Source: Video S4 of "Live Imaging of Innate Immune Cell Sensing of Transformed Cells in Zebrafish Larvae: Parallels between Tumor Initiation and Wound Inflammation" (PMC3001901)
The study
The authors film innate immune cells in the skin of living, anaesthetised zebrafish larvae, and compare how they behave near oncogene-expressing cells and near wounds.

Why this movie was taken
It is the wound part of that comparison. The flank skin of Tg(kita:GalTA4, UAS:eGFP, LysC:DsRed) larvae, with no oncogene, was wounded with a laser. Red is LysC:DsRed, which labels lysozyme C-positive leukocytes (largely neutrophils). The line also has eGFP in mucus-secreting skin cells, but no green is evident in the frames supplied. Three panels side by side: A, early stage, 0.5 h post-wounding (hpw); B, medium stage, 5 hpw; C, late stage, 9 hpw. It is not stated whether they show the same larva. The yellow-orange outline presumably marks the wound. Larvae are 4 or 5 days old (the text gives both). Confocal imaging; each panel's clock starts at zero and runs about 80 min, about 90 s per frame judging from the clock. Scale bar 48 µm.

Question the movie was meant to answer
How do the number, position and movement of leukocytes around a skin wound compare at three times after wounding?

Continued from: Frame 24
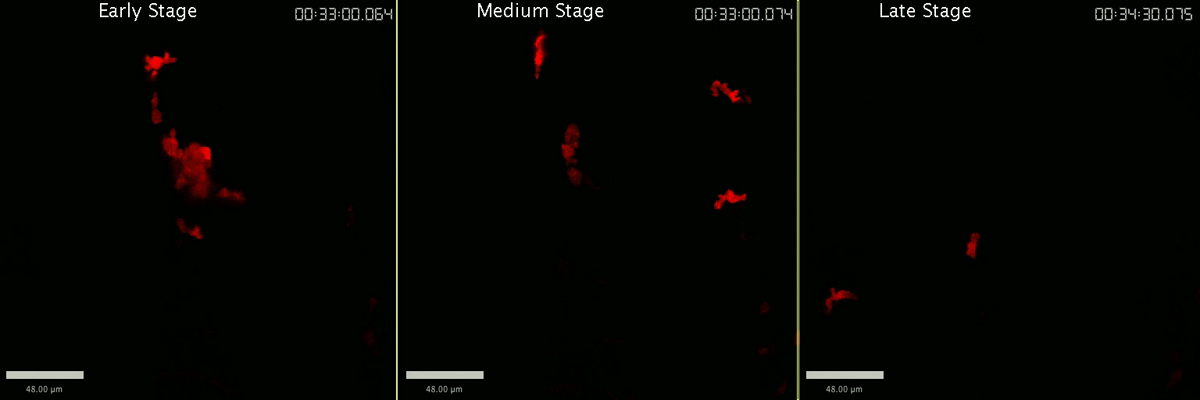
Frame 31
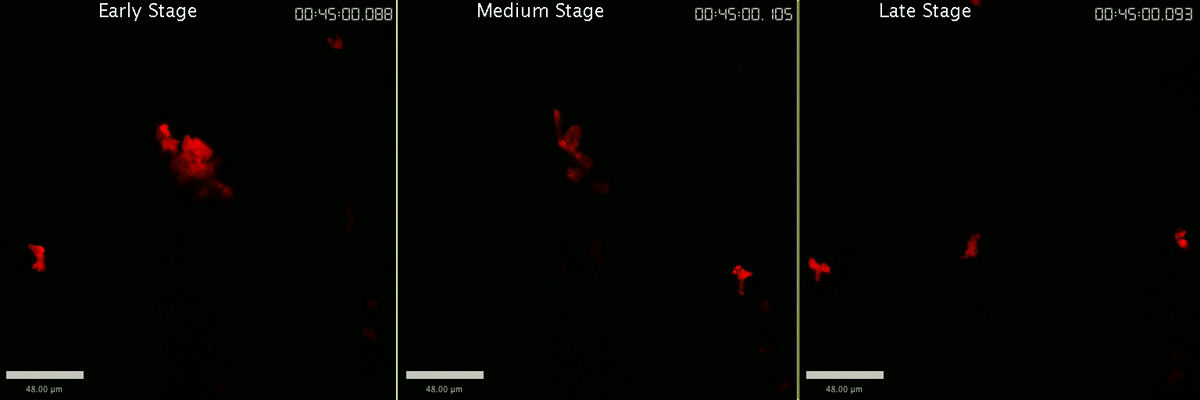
At 0.5 hpw the wound recaptures the bright newcomer above it after one more detour. This leukocyte approaches, backs away by nearly 30 µm, then turns and covers over 40 µm to join the cluster's upper margin. The dim cell ahead of it and the separate ones below are also no longer distinct, probably absorbed into the cluster or at another depth. Two more leukocytes enter the area, and one moves nearly 20 µm inward, so supply continues. Repeated reversals ending in contact fit cells that lose and re-sense a local cue, though none is imaged.

At 5 hpw the leukocyte I called a real exit reverses and ends as a dim body against the wound group, so it was another excursion. A distant cell, if matched correctly, also dims as it comes some 40 µm closer. Residents are thus not simply draining away.

At 9 hpw the leukocyte below the wound keeps the position it has held since the start, now 45 min, reshaping slightly without travelling; the brief contact with a passing cell did not dislodge it. Others cross the edges. A long-term resident and roaming cells therefore coexist, without convergence.

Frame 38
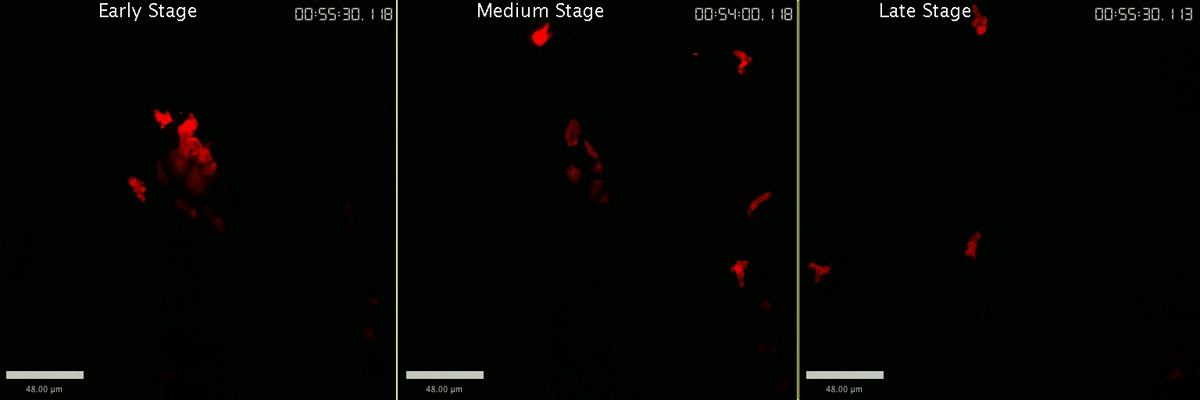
At 0.5 hpw the wound keeps both attracting and releasing leukocytes. A cell far below and to one side covers about 75 µm to the cluster's flank. It makes its run while dim, probably deeper, averaging about 13 µm/min, then brightens and slows to about 5 µm/min as it nears, and mainly reshapes just short of contact. Slowing near the wound could reflect saturating or conflicting cues, or crowding. Meanwhile two cells leave the upper margin in close succession, get about 25 to 40 µm out, then turn back; one appears to rejoin and the other stops at the edge. Their shared turn suggests a common local signal or contact between them.

At 5 hpw the wound still takes in a recruit: the dim cell that had been closing in from far off, if matched correctly, covers its last 40 µm in 3 min (about 13 µm/min) and merges with the lower end of the group. A bright, stretched leukocyte pulls off the upper end. Four or five dim bodies remain. A bright cell now sits some 70 µm away, but another entered nearby, so it may not be the emigrant. More leukocytes appear far off without approaching.

At 9 hpw the resting cell holds for a further 10 min while others cross the edges, still without convergence.

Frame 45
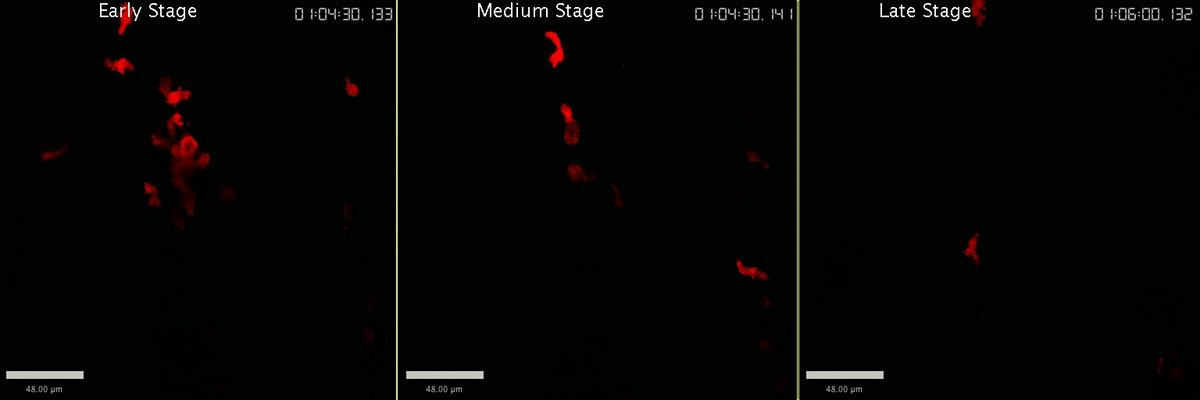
At 0.5 hpw the wound now releases leukocytes in a loose file, its broadest outward movement so far. The cell that had stopped at the upper margin leaves steadily, ending about 65 µm further out in some 10 min. A second peels off behind it, and a third bright group draws about 25 µm above the core. Their shared direction suggests a common route or an outward cue, or contact between followers. Repeated returns earlier mean I cannot yet call this reverse migration. Another cell that peels off the same margin dims, turns to one side and crawls over 50 µm at about 12 µm/min, while the flank cell stays. The core persists, one bright cell forming a ring around an unlabelled centre, perhaps a nucleus or vacuole.

At 5 hpw a bright leukocyte appears over the upper wound cell and shifts about 15 µm outward but stays in contact, while a dim one strays about 25 µm from the group and turns partway back. Searching still outweighs proven departure.

At 9 hpw the resting cell holds another 10 min as others cross the edges.

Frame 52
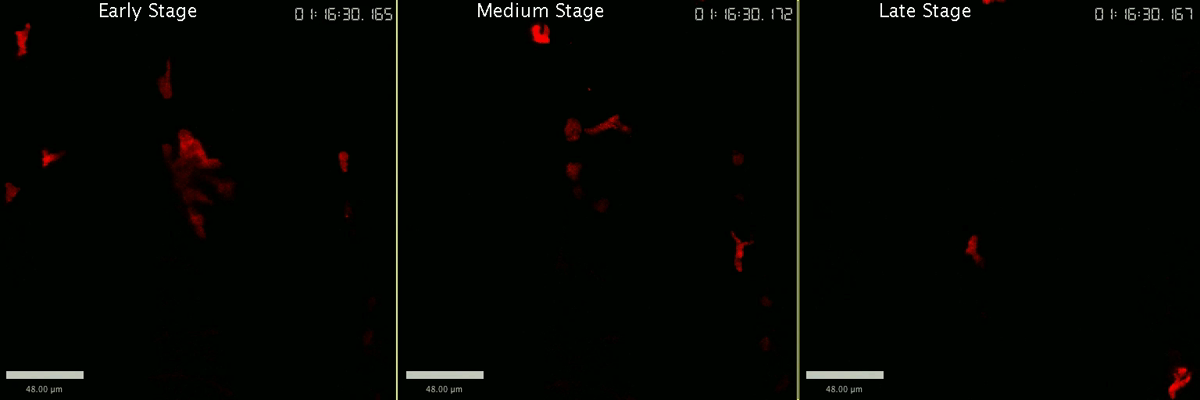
At 0.5 hpw the wound splits its outward file: leading leukocytes keep going while followers turn back. If matched correctly, one leader skirts the edge of the field and now sits about 130 µm from the core. The dim cell that had turned to one side also keeps going after a pause of several minutes and is now about 115 µm out, followed in view throughout. Together they are the strongest case yet for lasting departure. The bright cells behind the leaders drop back into the cluster, leaving one dim cell parked about 30 µm out, and the two emigrants have taken different headings, so a common outward cue now looks less likely. Another leukocyte leaves the core's side and covers over 60 µm in 4.5 min (about 15 µm/min), dimming midway, probably as it changes depth. The waiting flank cell apparently merges, and the core fans into elongated arms, so retention and exit run together.

At 5 hpw the bright visitor pulls about 30 µm away, then a bright cell stretches from the other side of the same dim, rounded resident, probably the visitor returning. The residents stay nearly fixed, suggesting a settled population alongside mobile ones.

At 9 hpw the resting cell has now held its place for the whole movie, over 75 min, reshaping without travelling; it could be a macrophage, but LysC cannot say.

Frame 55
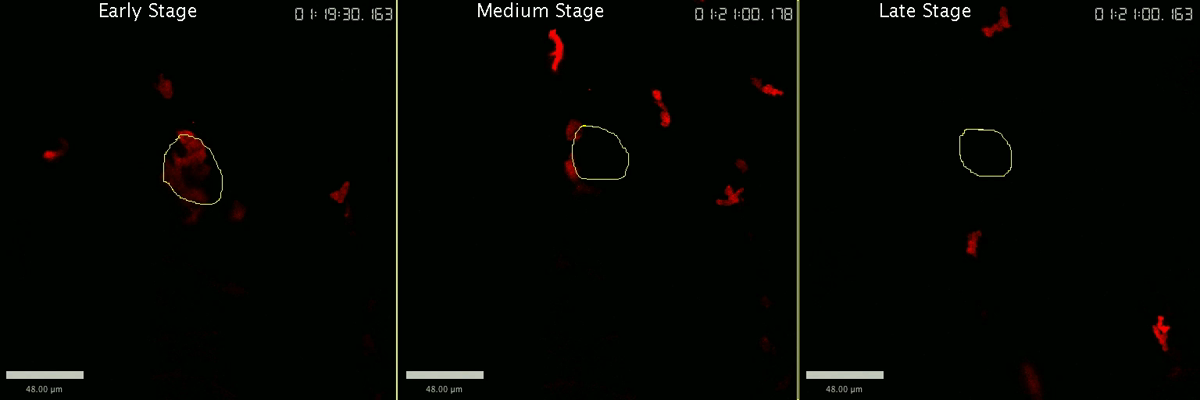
The 0.5 hpw wound ends as it has behaved throughout, holding a leukocyte core while its margin exchanges cells, although the labelled area around the wound centre has shrunk by about a third since the early part of the movie. Departures, cells moving deeper or some bleaching could all contribute. Most of the fanned arms retract into a compact mass. One elongated cell leaves the lower edge, reaching roughly 45 µm out while fading, probably as it goes deeper, and another separates beside it. Both far emigrants reach the field edge and leave view without turning back, so lasting departure remains their best reading. The parked upper cell stays put.

At 5 hpw the bright visitor breaks from its dim resident, covering about 27 µm in 90 s, then extends several arms and turns. Such branching often accompanies a change of direction. The redrawn outline puts the residents along one margin, with the interior empty, so my "wound group" is now better called a margin group.

At 9 hpw the outlined wound is empty and the resting cell still holds, while another gains about 30 µm toward the wound without arriving. Across the panels, local accumulation falls far more than motility does. That is consistent with a fading retention cue, after which tail-fin neutrophils are best modelled as dispersing without direction (PMC3413999), although different larvae could differ.

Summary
Damaged epidermis attracts leukocytes, which crawl in, gather and later disperse. Larval fin studies implicate hydrogen peroxide and chemokines, but no signal is imaged here. At 0.5 hpw, about a dozen LysC-positive cells, probably mostly neutrophils, lie in or near the wound. Several approach at 10–15 µm/min within the first minutes, and by 13:30 most of the nearby cells have merged into a compact cluster. The cluster persists to the end while its margin exchanges cells: many excursions end in return, late responders join at about 22 to 26 min, and after about an hour at least two cells appear to leave for good. Labelled area around the wound centre falls by about a third over the movie. At 5 hpw, two dim bodies stay at the same site throughout, while other cells visit, leave and roam; one recruit still arrives from far off at about 48 min. At 9 hpw, the wound is empty except for one cell that enters its upper edge at about 21 min and backs out within 5–6 min. Some surrounding cells migrate at up to roughly 18 µm/min and one rests, without sustained convergence.

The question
The movie answers partly. Leukocyte number at the wound is clearly highest at 0.5 hpw, low at 5 hpw and almost always zero at 9 hpw. In the companion control movie of unwounded flank skin from this line, mostly no or one labelled cell is in a similar field, so the late wound is approaching, though not clearly at, that level. Position changes from a dense central cluster to a small group in or along the wound, then to scattered cells; the redrawn 5 hpw outline makes "inside" versus "margin" uncertain. Movement differs mainly in its target: 0.5 hpw cells converge and return (00:00–00:45), 5 hpw cells mix residents with visitors, and 9 hpw cells roam or rest. Separately visible travelling cells move at a median of about 5, 6.5 and 4 µm/min at the three stages, so late cells may be somewhat slower, but they are few. Some clock stamps repeat and then catch up, and the frames are evenly spaced at 90 s, so rates can be read. One wound per stage, possibly from different larvae, and cells changing depth prevent a firm resolution time course.

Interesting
1. Early leukocytes repeatedly leave the cluster and return. They may lose and re-sense a local cue, or be jostled out by crowding. In ventral fin wounds, Cxcr1 promotes clustering and Cxcr2 supports such two-way movement (PMC6856356), so a shift between receptors is another possibility. I am fairly confident of the pattern, less so of individual identities. Photoconverting single cells and tracking them in 3D, with and without Duox inhibition or Cxcr2 loss, would test this.

2. Some cells do not travel while others roam. One 5 hpw resident keeps a smooth oval outline, and a 9 hpw cell below the wound stays within about 6 µm for the whole 81 min, although it reshapes and a passing cell overlaps it. These could be macrophages, or neutrophils paused, adherent or dying. Identity is uncertain. Co-imaging mpx and mpeg1 reporters with a death marker would tell.

3. At 0.5 hpw, neighbouring cells respond at different times; the lowest one sits still for about 10 min, creeps, then runs in at about 15 µm/min from about 19:30. Sensitivity, prior exposure or an uneven cue could explain this. I am moderately sure of the delay. Imaging HyPer and a calcium reporter during tracking would separate cue from cell state.

